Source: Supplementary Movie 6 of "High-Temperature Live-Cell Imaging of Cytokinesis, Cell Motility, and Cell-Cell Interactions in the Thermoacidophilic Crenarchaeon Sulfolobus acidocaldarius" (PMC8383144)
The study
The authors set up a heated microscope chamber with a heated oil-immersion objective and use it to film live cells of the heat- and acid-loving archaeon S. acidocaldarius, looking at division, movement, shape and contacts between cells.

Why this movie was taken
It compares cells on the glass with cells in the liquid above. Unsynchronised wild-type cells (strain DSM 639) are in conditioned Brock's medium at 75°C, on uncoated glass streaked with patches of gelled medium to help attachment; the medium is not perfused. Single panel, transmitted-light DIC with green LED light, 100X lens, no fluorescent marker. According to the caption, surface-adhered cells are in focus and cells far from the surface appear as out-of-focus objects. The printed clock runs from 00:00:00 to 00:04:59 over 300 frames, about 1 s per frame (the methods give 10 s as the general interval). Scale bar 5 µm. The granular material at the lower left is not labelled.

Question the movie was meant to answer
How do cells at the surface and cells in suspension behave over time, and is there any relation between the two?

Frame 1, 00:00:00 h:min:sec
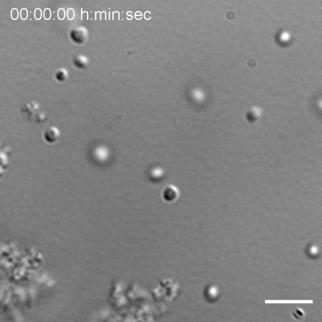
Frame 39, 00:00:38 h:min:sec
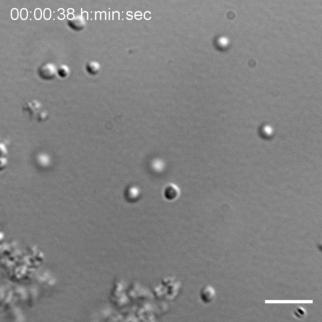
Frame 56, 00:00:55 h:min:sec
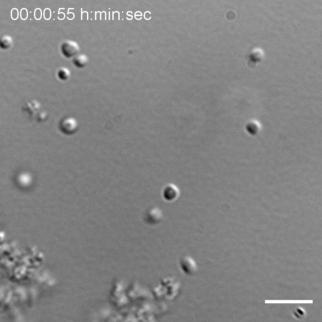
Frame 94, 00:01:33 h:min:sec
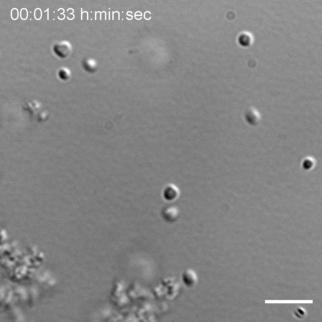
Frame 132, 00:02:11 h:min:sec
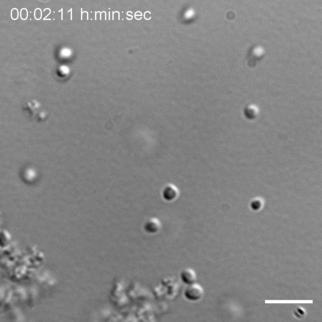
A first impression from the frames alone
One loosely confined cell keeps the same centre for the whole movie while firmly held cells let go. Seen: the cell sampled through all five minutes stays in a roughly round patch with a radius of a few micrometres, changing focus repeatedly and never locking still or escaping. Over the same time the small upper-left cell, the central cell and the cell released at 3:59 all lose firm holds. Inference: the loose state may be a distinct, long-lived attachment on one strong thread rather than a weak version of firm holding. Firm holding could then be several short-lived bonds added on top. Identity is not certain at every moment because other cells visit the area.

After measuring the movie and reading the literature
One heat-loving microbe stays loosely leashed for five minutes
In a five-minute film at 75°C, one cell keeps jiggling within about 3.5 micrometres of one spot, as if on a single soft leash, without sticking fast or escaping, while three cells that had been firmly stuck come loose.

What cannot be tested comes first: the movie has no filament label, flow or mutants, so the leash itself is inferred, from one cell in one movie.

At 75°C, Sulfolobus acidocaldarius cells here sit firmly on the glass, drift past, or do something in between. I viewed the upper-right cell's patch in every frame and tracked it, correcting fifteen frames where visitors crossed. The observation holds. A cell stays within 3.5 µm of one centre for five minutes, median 1.2 µm. Its mean squared displacement levels near 4 µm², close to the 4.3 expected for confinement. It comes into focus 46 times, never for more than 4 s, and is never held: its quietest ten seconds show 0.54 µm of motion, against 0.006 µm for the firm central cell. With all visitor periods removed, four segments share one centre within error and one cell size. A swap with a similar cell remains possible at contacts, and a finer test finds slight wander on one axis (p = 0.02).

A soft leash and heat are the likeliest cause. Relaxation and spread imply diffusion near 0.5 µm²/s, about half that calculated for a free cell-sized sphere, plausible close to glass. Neither swimming nor pilus retraction is needed; transparent gel is not excluded.

The contrast with firm cells is real: three of three named cells let go, near frames 125, 240 and 247. One of them was loose before, firm from about frame 202 to 239, and loose after. This suits firm bonds added to a loose link, but also a simple range of bond numbers. Against a distinct loose state, two of three loose cells show displacement that keeps rising (9.6 and 6.0 µm² at 80 s). A long-lived fixed anchor is thus seen once. Nothing identifies a thread.

The source paper discusses saltatory surface motion, not loose tethering; all its figures were viewed. Its other movies, at about 10 s intervals, cannot test this. The same group's 2024 paper, PMC11178785, with the same imaging, reports a constrained or tethered wild-type sub-population lost without archaellum protein ArlJ, pointing to an archaellum at least as much as a thread. What remains new is one cell's reach, stiffness and thermal match, and one loose-firm-loose switch: a clean example of a known kind. Faster imaging of archaellum, pilus and thread mutants would decide.

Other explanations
1. Cells using the patch in turn: about 7%. FOR: contact frames 4-6, 124, 181-186. AGAINST: one cell always remains; equal centre and size in four clean segments. An exchange would still need an anchor.
2. Free cell lingering by chance: below 1%. At D 0.5-1 µm²/s it would travel well beyond 10 µm in 300 s; two other cells show rising MSD by the same method.
3. Gel hollow, invisible debris or eddy: about 10%. AGAINST: no visible anchor or wall in the median image, gradual edge. Transparent gel not excluded.
4. Active Aap pilus movement or archaellum rotation as main driver: about 8%. FOR: Aap retract at about 0.3 µm/s. AGAINST: about 1 µm steps each second, matching the thermal estimate. It could add the slow wander.
5. Many weak re-forming bonds: unlikely as main cause; published amplitudes are tens of nm, here about 1 µm per axis.
6. Drift or focus change of the microscope: excluded laterally, central cell steady to 0.02-0.07 µm per axis in frames 51-200. Displacements of this cell do not follow neighbours' (-0.08 to 0.05), but those neighbour tracks contain mix-ups, so this is weak.

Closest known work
PMC11178785 (opened in passages), same group, 2024, nearest. SAME: species, 75°C DIC on glass, 5 min at 1 frame/s, MSD; a wild-type sub-population 'possibly constrained or tethered', lost in ΔarlJ, so archaellum tethering suggested, threads as a possible alternative; ΔaapF cells wobble about a fixed point; some ΔaapB and ΔaapX cells very loosely attached. LEFT AS NEW (passages read): one cell's reach, soft stiffness, thermal comparison and focus changes, and one loose-firm-loose switch.
PMC5491521 (opened in passages): bacteria on glass, confined Brownian motion by multiple reversible tethers. DIFFERS: nanometre amplitudes.
PMC11607397 (opened in passages): archaellum, Aap and thread structures; threads stiffer, Aap more flexible, archaella also adhesive. DIFFERS: no live tethering.
PMC5871681, PMC9715654, PMC11178815: abstracts only.

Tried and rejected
Two automatic trackers: false detections, swaps at crossings; replaced or corrected. Neighbour tracks collapsed onto one cell; near-centre cell re-tracked and viewed in every frame; its track is misplaced in a few frames (188-189 seen). The small upper-left track after 125 was not checked frame by frame, so its rising MSD is less secure. Radius against in-focus contrast as a hinged-rod test: correlation 0.35 over all frames, 0.08 after thinning; nothing claimed. Height from blur: no calibration. Lower-right object not counted as a cell.

